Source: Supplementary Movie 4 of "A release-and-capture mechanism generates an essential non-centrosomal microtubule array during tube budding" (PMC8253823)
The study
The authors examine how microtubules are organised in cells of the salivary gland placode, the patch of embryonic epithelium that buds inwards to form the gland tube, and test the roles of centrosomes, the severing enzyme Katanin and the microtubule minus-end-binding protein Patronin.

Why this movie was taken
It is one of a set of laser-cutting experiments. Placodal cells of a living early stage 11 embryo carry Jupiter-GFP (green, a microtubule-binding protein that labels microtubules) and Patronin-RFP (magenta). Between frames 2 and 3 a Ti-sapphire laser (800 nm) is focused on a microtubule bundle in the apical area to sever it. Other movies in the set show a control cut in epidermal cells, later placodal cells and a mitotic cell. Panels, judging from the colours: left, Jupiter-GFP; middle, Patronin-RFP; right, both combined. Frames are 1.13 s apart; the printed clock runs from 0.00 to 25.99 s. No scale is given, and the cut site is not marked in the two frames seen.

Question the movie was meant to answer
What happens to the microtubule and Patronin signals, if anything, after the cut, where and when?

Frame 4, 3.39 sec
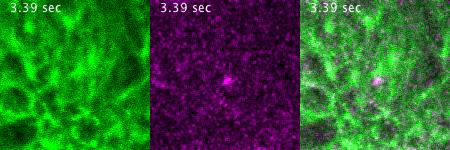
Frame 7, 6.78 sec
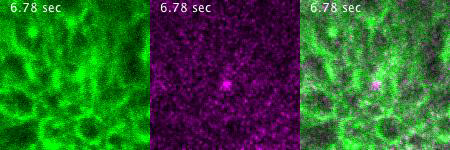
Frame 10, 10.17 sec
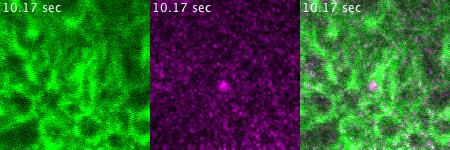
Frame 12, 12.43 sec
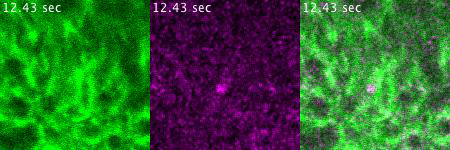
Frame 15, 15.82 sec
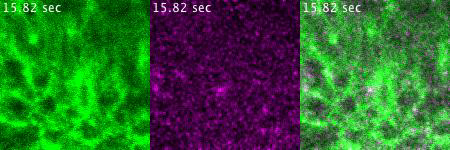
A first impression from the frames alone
The two sides of the cut behave differently, with a single Patronin focus at the stable side. Seen: the thick stub keeps its end beside the Patronin focus, the thinner segment across the gap dims until about 4.5 s, and only one lasting focus forms. Established: new uncapped plus ends usually shrink faster than minus ends. Inference: the apical bundle may be largely of one polarity, with capped minus ends on the stub and shrinking plus ends on the other side. A mixed-polarity bundle should put Patronin on both faces. That would make a single cut a polarity readout in placodal cells.

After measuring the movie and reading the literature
One-sided fading after a microtubule cut, weak
In one film of one laser cut across a microtubule bundle in a fly embryo cell, one side of the bundle faded for about two to four seconds more than the other while a red spot stayed at the cut, but the effect is small and the spot may simply mark where the laser hit, so it cannot yet tell which way the microtubules point.

Three tests that this claim needs cannot be run on these files: EB1 direction in the bundle before the cut, many cuts scored by side, and the same cut in an embryo with GFP but no Patronin-RFP. A stand-in test, cuts where polarity is known, came out 1 of 2.

Cutting a microtubule exposes a plus end on one face and a minus end on the other. Plus ends normally shrink faster and Patronin binds minus ends, so a bundle of one polarity should show a shrinking face and a capped face. The first reader saw that in Movie 4, one cut.

The gross event is real. In frame 3 Jupiter-GFP at the site falls from 217 to 137 and a single red focus appears at full brightness. The asymmetry is weak. The upper stub stays at 233-238 while the lower segment falls from 182 to 144 and 133 and is back by frame 9. Such a drop is rare among single pixels, but comparing two sides against random pairs gives 3.4% over one frame and 15% over two, and the aligned loss centroid does not stay on one side. The darkening is flat, without a retreating end.

The focus does not choose the stub. In frame 3 it lies within about 2.4 px of the gap centre and looks stub-side only because the gap then opens the other way. One blob as wide as the gap could hide signal on both faces.

In the late placode (Movie 5), with minus ends apical, green loss spreads towards the lumen while the red spot stays, as predicted, although part of that offset is present from the first frame. In the spindle (Movie 6) the red focus stays on the pole side, 7-9 px from the darkest part of the gap, where new plus ends should be. It does move poleward, as carried minus ends would, but the pole itself moves by most of that distance. The control shows no focus.

The nature of the spot is untested. It is at full strength at once and matches the damage. GFP can turn red in fly cells at 405 nm, and the control was cut where little GFP was present. This remains a possibility only.

The paper reports the focus as recruitment to new minus ends and measures one box over both faces. CAMSAP1 reaching cut minus ends is known from spindles, and cuts have been used to read microtubule length and polarity. What is left as new is a possible one-sided loss in one placodal bundle, not established here.

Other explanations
The options overlap and do not sum to one.
1. Polarity readout, as proposed (about 12%). For: Movie 5, minus ends apical; loss centroid moves from about -4 to -9 px (lumen side, expected plus ends) while red stays within about 1 px in frames 3-6; Movie 4 lower segment dims after one frame. Against: focus starts mid-gap, Movie 6 is on the wrong side, flat darkening, weak paired null. Movie 5 is itself qualified: the 5 px offset is already there in the first frame after the cut, and the loss centroid also shifts across the axis by up to 4.5 px, so an off-centre damage zone could do it.
2. Laser-made red signal, such as GFP green-to-red conversion or a burn product (about 30%). For: full strength in the first frame, coincident with green loss; appears in a spindle whose red channel was black before (display thresholding could hide faint Patronin). Conversion is documented in fly cells with 405 nm light, not shown at 800 nm. The control was cut where there were no microtubules, so it cannot exclude it. Against: the spindle group mean rises slightly and holds for 10 s, and placode cells really do accumulate Patronin in fixed tissue.
3. Focus or tissue shift behind the lower dimming (about 20%). For: flat, reversible darkening; scene shift of 1-2 px from frame 5. Against: it begins in frame 4, before the drift.
4. Mixed-polarity bundle with Patronin on both faces, unresolved (about 25%). For: focus mid-gap, one blob about as wide as the gap. Against: no direct evidence of two foci.

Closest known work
Nearest opened: PMC5706958 (passages): laser cuts of k-fibres in PtK2 cells recruit GFP-CAMSAP1 immediately to new minus ends, which then move poleward. Same idea, with the side resolved and polarity known; differs in species and mitosis.
PMC8253823 (opened): same movie and focus; no comparison of sides found.
PMC5814149 (opened, passages): laser cuts in Xenopus extract spindles launch depolymerisation waves, two towards the poles with mixed polarity. Same use of a cut as a readout; no Patronin.
PMC4493561 (opened, passages): GFP green-to-red conversion in plant, Drosophila and rat cells at 405 nm; bears on the artefact rival.
Search abstracts only: PMC6469034, PMC8335404, PMC4943857, PMC7405548.
Left as new: only the possible one-sided Jupiter loss in an interphase placodal bundle, 1 cut, not established.

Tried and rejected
Looked for two foci by fitting: one blob, but resolution is limiting. Looked for a receding end in the kymograph: flat darkening instead. The pixel null made the lower drop look very rare (0.06%); the paired null weakened it to 3.4% and 15%. Rigid alignment changed the profiles little and gave no steady one-sided centroid in Movie 4. First alignment script failed on Movie 4 and was rerun. Movie 1 (EB1/Cnn, uncut, different cells) was opened but not analysed; it cannot give the polarity of the cut bundle. Movie 2 was not opened.

